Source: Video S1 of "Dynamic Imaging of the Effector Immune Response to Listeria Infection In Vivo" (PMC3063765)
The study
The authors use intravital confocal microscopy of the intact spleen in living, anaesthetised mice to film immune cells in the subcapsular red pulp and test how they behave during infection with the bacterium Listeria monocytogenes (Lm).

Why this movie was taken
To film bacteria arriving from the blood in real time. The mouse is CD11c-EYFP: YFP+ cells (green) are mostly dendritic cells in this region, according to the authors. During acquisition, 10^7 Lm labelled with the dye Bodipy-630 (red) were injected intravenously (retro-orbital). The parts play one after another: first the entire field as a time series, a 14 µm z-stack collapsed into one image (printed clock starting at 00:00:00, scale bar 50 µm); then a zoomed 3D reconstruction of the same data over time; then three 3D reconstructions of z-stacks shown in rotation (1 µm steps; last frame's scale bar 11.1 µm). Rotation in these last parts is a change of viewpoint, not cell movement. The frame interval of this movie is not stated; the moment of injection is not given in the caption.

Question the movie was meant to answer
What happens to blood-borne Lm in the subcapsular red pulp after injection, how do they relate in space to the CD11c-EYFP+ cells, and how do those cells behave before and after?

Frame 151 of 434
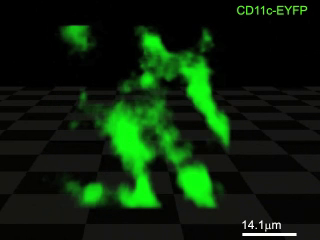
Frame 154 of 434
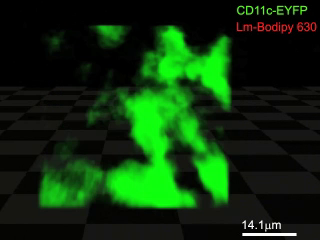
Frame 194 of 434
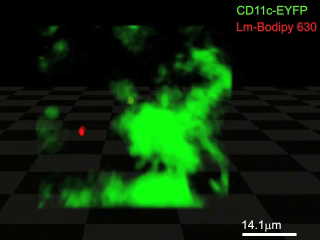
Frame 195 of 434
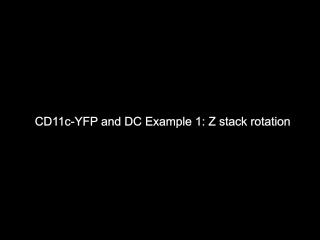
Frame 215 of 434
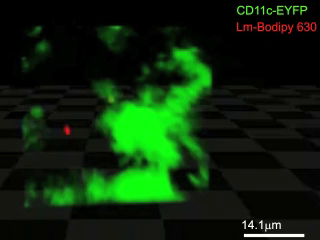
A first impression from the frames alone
EYFP+ membrane seems to build up around one lodged Lm over about 10 minutes. Seen: at frame 174 (33:00 on the inferred clock) this particle shows almost pure Bodipy-630 signal with little EYFP around it. At frame 186 it is strongly mixed and EYFP+ material reaches up beside and past it. At frame 194 it sits at the lower edge of a broader dim EYFP+ patch. The first particle, about 13 µm away, ends unmixed. Inference: a dendritic process or veil may grow onto the bacterium and wrap it. That would be a local, single-cell response within minutes, missed when judging the network only for collective change. Alternatives are depth drift bringing a neighbouring cell into view, stacking in the see-through rendering, or Bodipy dimming that makes EYFP dominate. The other particle's brief tint change near 39:00 warns that part of the effect may be optical.

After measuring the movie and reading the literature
Green cell signal rises around one bacterium
In a living mouse spleen, dim green dendritic-cell signal does increase around one trapped Listeria over about ten minutes, but a similar rise occurs at about one in nine comparable places without a tracked bacterium and the colour depends strongly on viewing angle, so active wrapping is not shown.

The question is whether a dendritic cell in the living spleen builds membrane around one trapped Listeria in about ten minutes. The decisive tests, raw 3D signal and an inside/outside stain, cannot be run on this rendered movie, and the available controls do not single out the bacterium.

What is seen. Around the second bacterium, rendered EYFP rises from 47 to 135 units between frames 165-174 and 185-194, and the surrounding rings rise about fourfold. This holds for 1 of 4 lodged bacteria followed: the first bacterium's ring is flat, and two others change from 70 to 84 and 20 to 22. The reader's start frame was favourable, because the particle already looks mixed at frames 165 and 172. In the collapsed field series EYFP following it rises from 34 to 53 while red stays steady, 41 / 38 / 43.

What speaks against wrapping. The colour depends on viewpoint: in the last stack this bacterium has red maximum 75 from the front and up to 241 from behind, and the bare first bacterium turns green-yellow when rotated behind the cell. Dim EYFP advances about 3 µm toward the bacterium, but 7 of the other 35 directions advance as much. Of non-overlapping matched points away from it, 1 of 9 gains as much in the same period; in earlier, mostly pre-injection windows it is 1 of 12, 3 of 15 and 2 of 16.

What speaks against my reading. The bright cell edge does not advance toward the bacterium (ranks 31 and 35 of 36), so it is dim material, not the cell body, that reaches it. The rise is in the upper tail of every control. The bacterium looks mixed from every angle, so contact with EYFP is probable. The rear view exists only for the last time point, so covering earlier on is inferred, and depth drift remains possible because the particle sits at the stack edge.

I infer that a cell edge that constantly changes shape has placed dim EYFP beside and in front of a bacterium lodged against it. This concerns one cell and one bacterium.

The paper reports bacteria within or at the periphery of these cells, with probing before and after, and proposes early phagocytic compartments or fine dendrites. Figure 1A and 1C, Box 2, very probably show this bacterium at 10 minutes, and Figure 1D shows another merging over 13.5 minutes. Figures 2 and 3 cover other experiments; Text S1 was unavailable. A malaria study describes the same cells trapping infected red cells. Only the local measurement is new.

Verdict: a real signal trend with an ordinary explanation; wrapping is not shown.

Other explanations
1. Targeted growth of a process that wraps this bacterium (about 15%). For: dim EYFP advances while the bright edge does not, contact is probable, and Fig 1D shows a similar merging in another example. Against: 1 of 4 lodged Lm; 8 of 36 directions (this one included) advance as much; 1 of 9 non-overlapping points matches the rise; no wrap contour resolved.
2. Slow z-drift bringing in other EYFP+ material (about 18%). For: the particle is at the stack edge, rendered red area falls from 59 to 28 px, and there is a large shift around injection. Against: collapsed red is steady, 41 / 38 / 43; whole-box green is 59-67; lateral drift after frame 58 is about 4 field px, though z-drift cannot be measured directly.
3. Bodipy fading alone (under 3%). Against: ring EYFP rises, collapsed red is steady, the rear view is bright.
4. Particle 2 inside a dim or EYFP-negative moving cell (about 4%). No marker; not excluded.

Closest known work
Nearest: PMC3063765 (source, opened). Same cells and bacteria; Fig 1D shows Lm and EYFP merging within minutes. Left as new: only a numerical local EYFP trace for one bacterium and its margin control, not a new behaviour.
PMC4450059 (opened): same CD11c-YFP red pulp cells, non-motile but extending protrusions, trapping or internalising Plasmodium-infected red cells by 15 min; different particle, no local build-up measured in the passages read.
PMC12402336 (opened): macrophage dendrite-like pseudopods enhance uptake of Gram-negative bacteria over hours; not induced by Listeria.
PMC3654440 (opened): splenic CD4+ DC position affects capture of blood-borne particles; no process dynamics in the passages read.

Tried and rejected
Repeated frames in the window: none (discontinuity at 151-154, before it). Whole-box brightening: rejected (59-67 from frame 166). Bodipy fading or loss of the particle as sole cause: rejected. My earlier statement that the cell body spreads toward the particle: withdrawn after the directional test. A check returned no output and was rerun as a check. EYFP is saturated in the cell body, so thresholds there are display-dependent.

